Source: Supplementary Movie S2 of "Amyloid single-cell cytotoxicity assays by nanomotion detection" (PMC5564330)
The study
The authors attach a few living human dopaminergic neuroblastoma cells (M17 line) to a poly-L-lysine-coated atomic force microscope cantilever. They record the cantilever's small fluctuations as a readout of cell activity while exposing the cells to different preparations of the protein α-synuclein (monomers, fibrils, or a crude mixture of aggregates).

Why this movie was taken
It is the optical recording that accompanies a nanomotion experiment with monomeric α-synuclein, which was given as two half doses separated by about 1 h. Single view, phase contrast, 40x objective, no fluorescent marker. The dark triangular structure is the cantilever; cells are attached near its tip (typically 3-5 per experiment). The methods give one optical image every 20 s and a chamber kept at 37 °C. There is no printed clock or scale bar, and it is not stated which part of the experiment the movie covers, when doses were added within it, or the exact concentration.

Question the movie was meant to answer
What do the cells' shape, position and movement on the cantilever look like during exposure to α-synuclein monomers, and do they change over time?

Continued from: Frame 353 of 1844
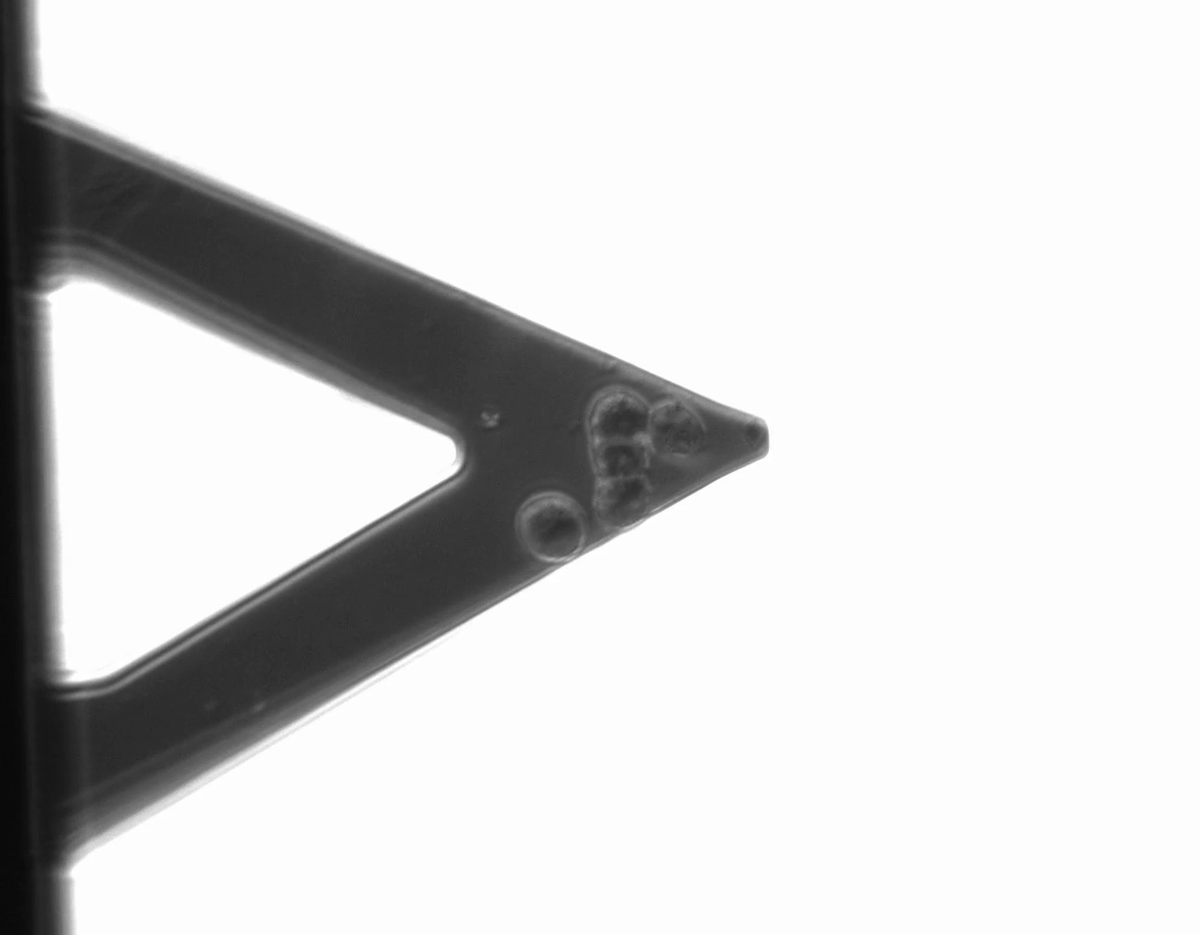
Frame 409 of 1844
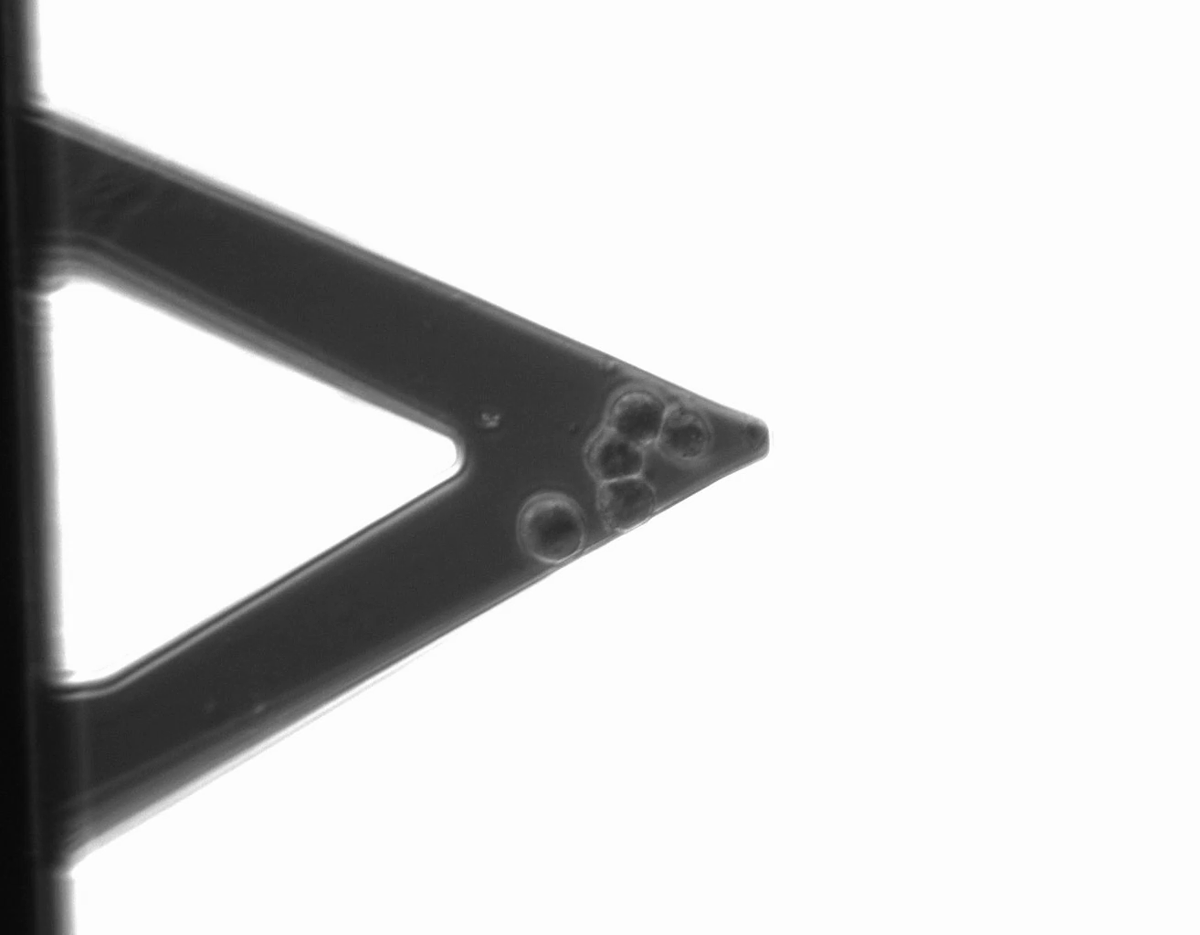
The three-cell column is buckling as its upper cell shifts toward the tip while the other two largely hold their places. Over these 56 frames (about 19 min at 20 s per image), the straight file becomes a bent chain with its middle cell at the bend, bulging slightly toward the lever's base. The change is gradual and clearest in the second half. The apex cell also shifts slightly tipward, keeping contact with the upper cell, so either the upper cell is crawling and pushing, or the apex cell is pulling on it; the frames cannot separate these.

The cells' bodies become rounder and the boundaries between them sharper, especially above the lower cell. Cortical actomyosin tension probably now outweighs cell-cell adhesion, shrinking the contacts without breaking them. The apex cell rounds up too, so the angularity at frame 353 was not the start of spreading. The overhanging cell barely changes, which argues against lever drift. No cell detaches or clearly blebs; a monomer effect remains undetermined.

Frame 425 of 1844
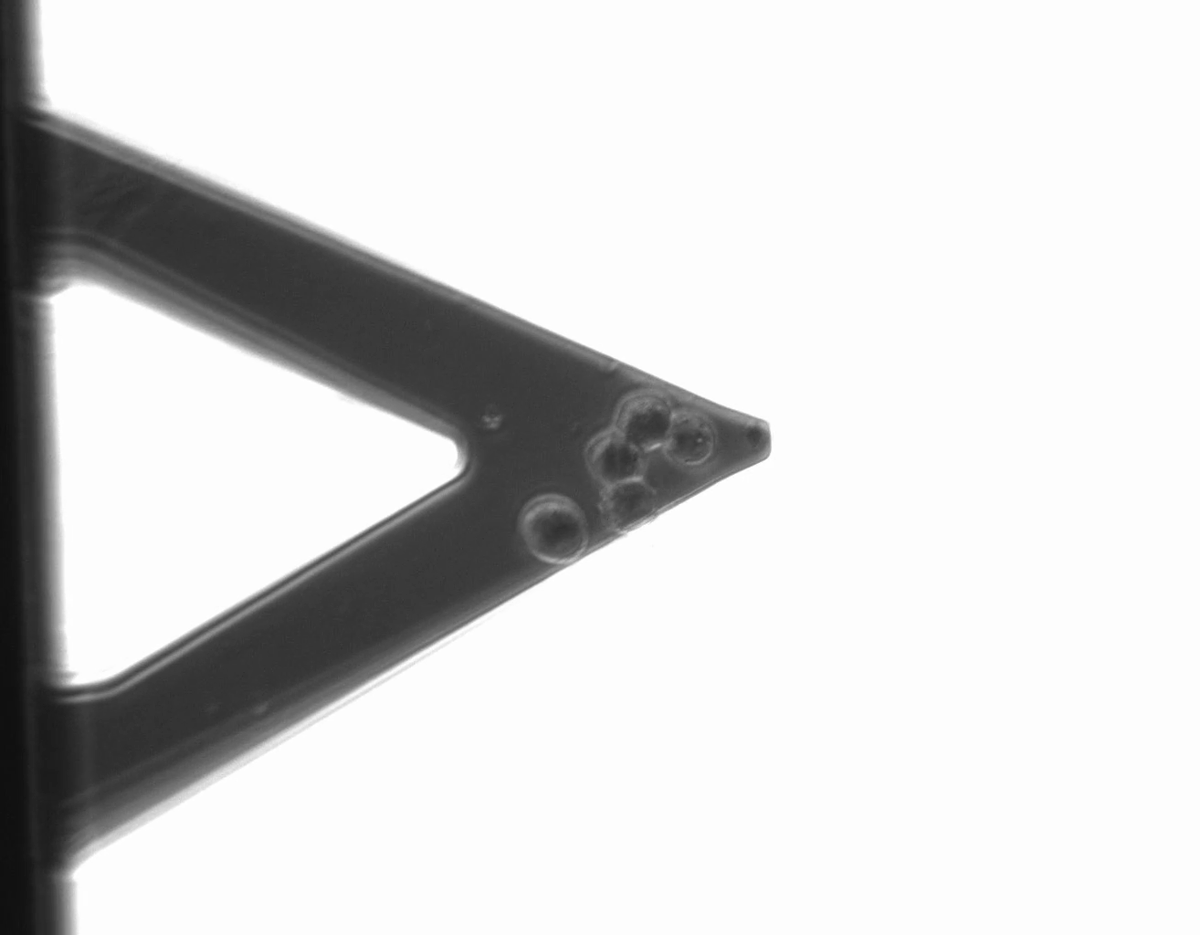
The group tightens abruptly right after frame 409: the apex and middle cells round up, the lower cell becomes squat along the lever's edge, and a bright gap opens beneath the upper cell. This falls between two images nominally 80 s apart, and the lever and its fixed base shift together at the same moment, so physical handling and a change of focus probably account for part of it. Contraction prompted by the disturbance is possible but not shown. Over the 16 frames, the upper cell also shifts slightly toward the tip, so the bend in the chain deepens a little while the contacts hold.

The lower cell's border facing the overhanging cell turns uneven and granular over the following images, before brightness steps up just before frame 425. That lighting step therefore did not create the roughness, although it adds to the blurred boundary with the middle cell. Actin-driven ruffling or minor blebbing could cause it. The lighting step also suggests a pause and restart in the recording, so the elapsed time (about 5 min at 20 s per image) is uncertain. An addition of protein is possible but unmarked, and one irregular margin is not evidence of monomer toxicity.

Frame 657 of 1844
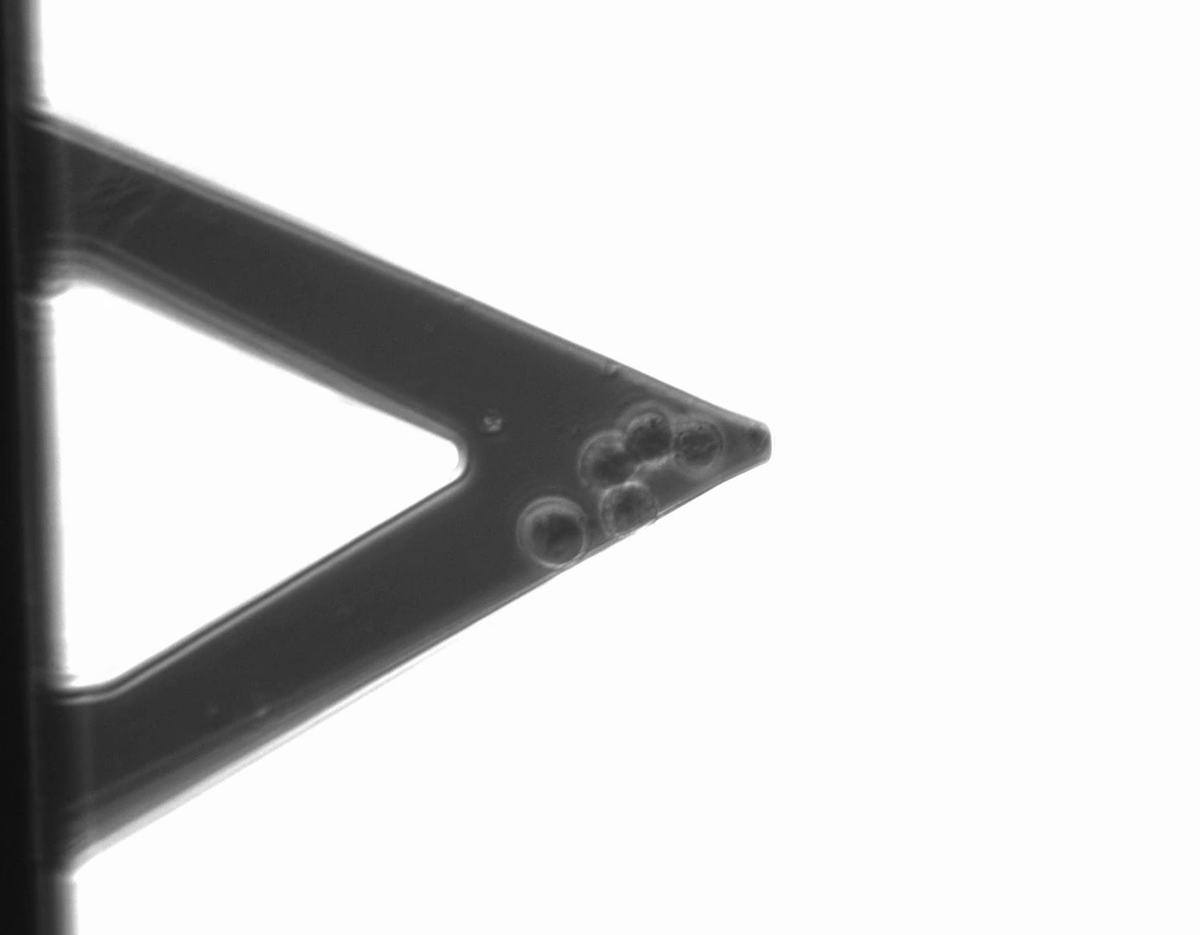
The three-cell chain is loosening at its lower joint while the middle, upper and apex cells settle into a slanting row toward the tip. Over 232 frames (about 77 min at 20 s per image), the middle cell shifts a fraction of its width toward the lever's base early on, then stays there, and its contact with the lower cell shrinks to a narrow zone or a slight gap. The upper cell does not continue its tipward advance; it draws back gradually from the opposite edge, farther than the lever drifts. Cortical myosin tension rounding the bodies and peeling weak contacts would explain both changes, though limited crawling may contribute.

The lower cell's ragged margin smooths within roughly the first half and stays rounded, so that irregularity was transient ruffling, minor blebbing or defocus rather than progressive damage. The apex cell looks more granular inside, but focus could contribute. The overhanging cell stays put. All five remain attached but poorly spread, so persistent rounding shows low spreading, not a monomer effect.

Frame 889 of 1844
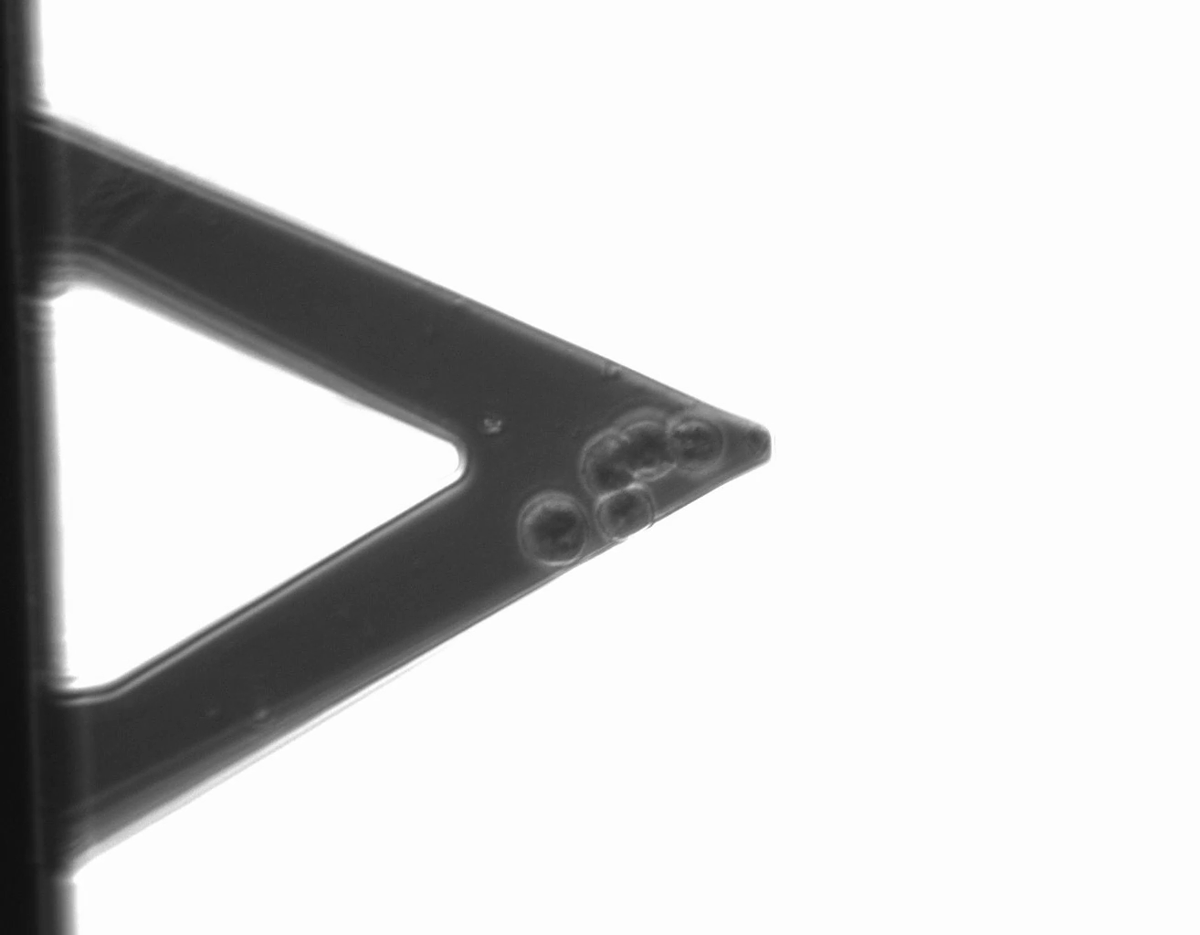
The upper and middle cells pull together into a compact, two-lobed pair, although the upper cell has just begun to move back out. Over these 232 frames (about 77 min at 20 s per image), they stay two distinct domes through roughly the first half. The upper cell sinks farther from the lever's opposite edge, by about a quarter of its width, until about a quarter-hour before this frame; it then turns and recovers more than half of that distance, while the notch between the two is still shallow. Cell-cell adhesion probably outweighed cortical tension at this contact during the approach, the reverse of the rounding inferred at frames 409 and 657; one cell partly overlapping the other would look similar.

The loosening seen at frame 657 does not become a separation: the lower cell stays close to the middle cell. The apex cell barely moves. The overhanging cell starts to edge inward, off the lever's margin, and its dark interior becomes patchier, perhaps through organelle movement, slow rotation or focus. All five cells remain attached without clear blebbing. Reversible contact changes suggest living cells, but do not reveal a monomer effect.

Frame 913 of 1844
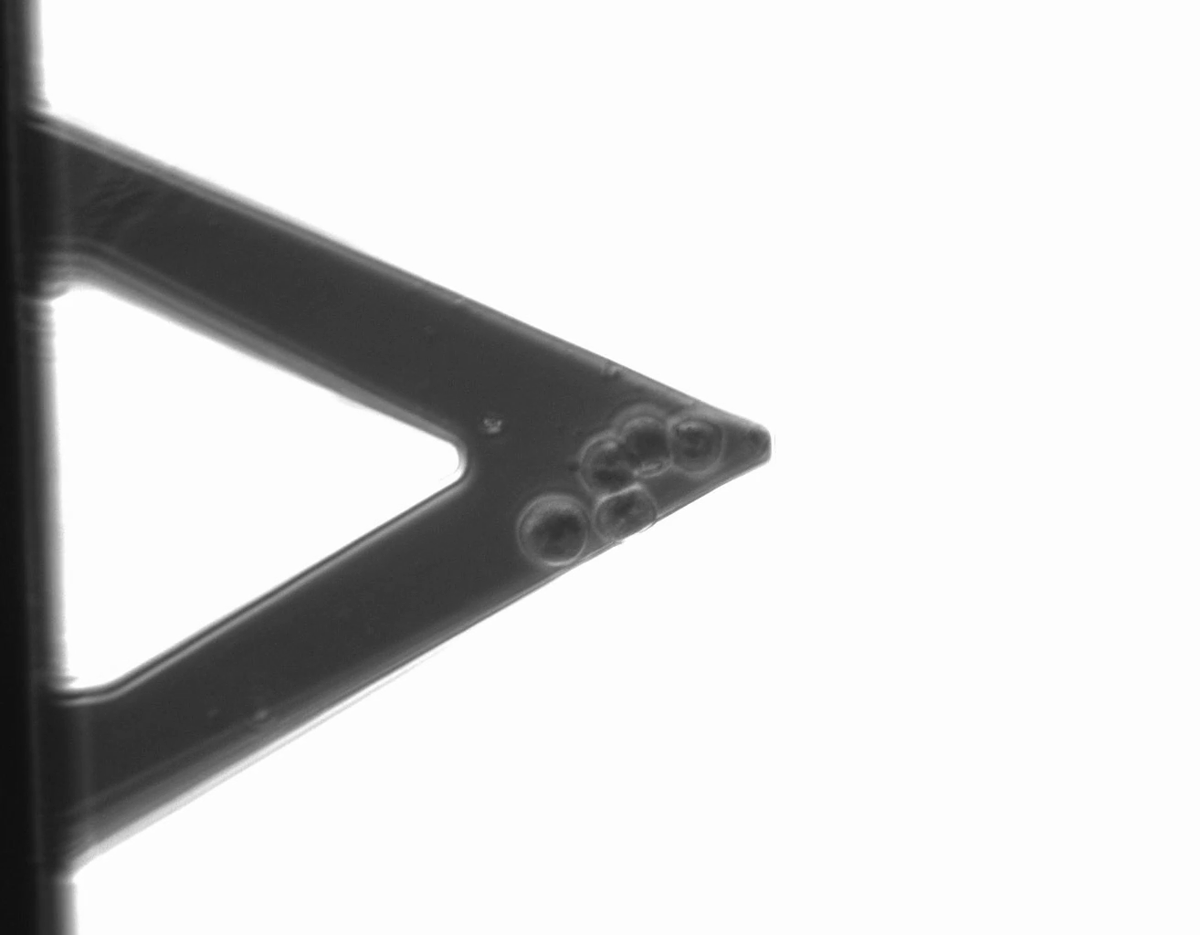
The middle and upper cells are rounding up against each other again, so the compaction seen at frame 889 is already partly reversing. Over these 24 frames (about 8 min at 20 s per image), the notch between them deepens and each regains its own domed outline, most clearly in the last third. The middle cell draws into a smaller, rounder body, with a tiny irregularity on its base-facing margin that could be a short protrusion, a small bleb or debris. Renewed cortical actomyosin tension probably outweighs adhesion at this contact, shrinking it without breaking it; a slight focus change may add to the sharper borders but would not by itself reshape the middle cell.

The lower cell becomes slightly more oblong along the lever's edge, perhaps through weak local spreading. The apex and overhanging cells hold their places. All five cells remain attached, and this back-and-forth at one contact suggests ongoing contractility, not a recognisable monomer response.

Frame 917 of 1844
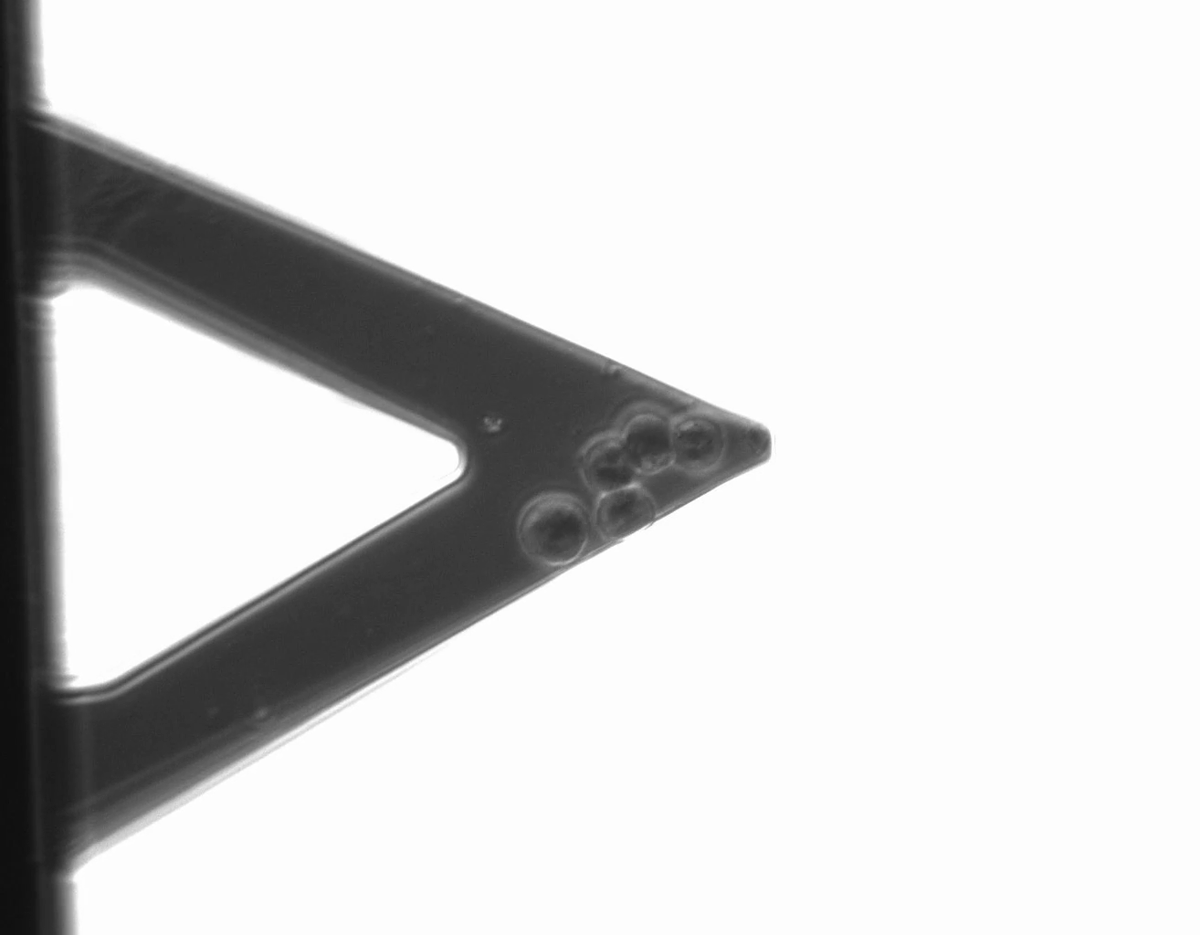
The middle and upper cells keep the rounded, clearly notched contact they had regained by frame 913 over these four frames (about 80 s at 20 s per image). All five cells stay attached in the same order, although the whole lever and its fixed base jump together between the two images, as they would if the chamber or stage were disturbed. The cells' weak attachments therefore withstand a physical nudge, while the slight changes in texture inside the upper and lower cells may be only a focus effect of it.

On the middle cell's base-facing margin, the tiny projection no longer stands out and only a slight unevenness remains. Debris moved by the disturbance is a simple explanation. A short protrusion, or a small bleb pulled back by the actomyosin cortex, would also fit, since blebs in other cells retract over about 1-2 min (PMC4632591). What caused the disturbance is not shown, so it cannot be taken as a dose. With no detachment or spreading blebbing, this gives no sign of acute injury, and a monomer effect remains undetermined.

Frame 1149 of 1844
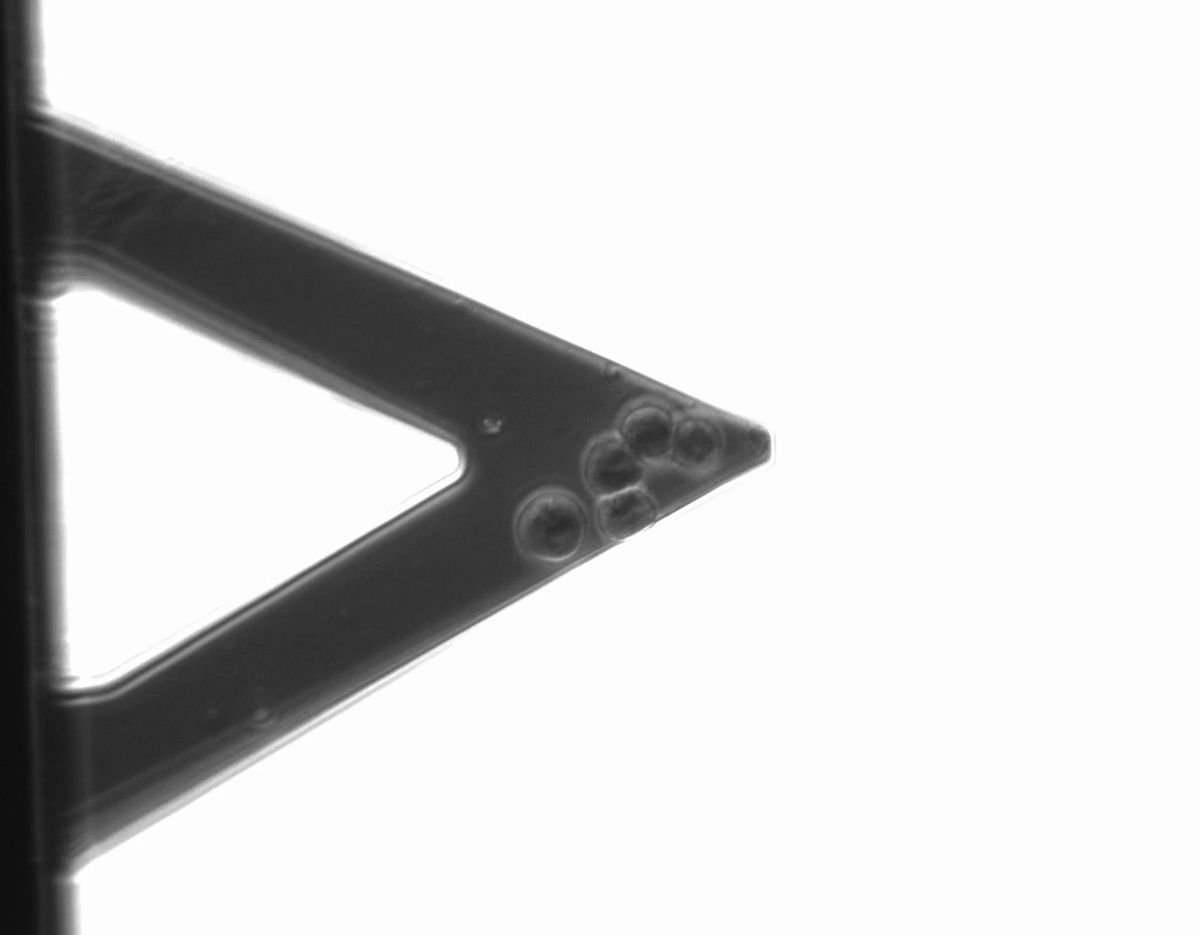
The upper cell continues to swing back toward the lever's opposite edge, but in bouts rather than steadily. Over these 232 frames (about 77 min at 20 s per image), it moves outward by about a fifth of its width in the first 15 min, settles most of the way back, then moves outward again near the end, for a net shift of about a sixth of its width relative to the lever. Short bouts of crawling or contraction against weak adhesions would fit this stop-and-go.

As the upper cell moves off, the middle cell shows a larger, rounder outline, so its small size at frame 913 may have been partly overlap by the upper cell, not only contraction. It faces the lower cell across a straight seam. Two tense cortices pressed together would flatten such a border, but the seam also brightens, as a narrow gap would, so phase contrast cannot show whether the joint has tightened. The lower and apex cells stay nearly in place. The overhanging cell slips farther inward from the lever's margin and begins to rock slightly between images, as a round cell on few adhesions might. All five remain attached without clear blebbing; any monomer effect remains undetermined.

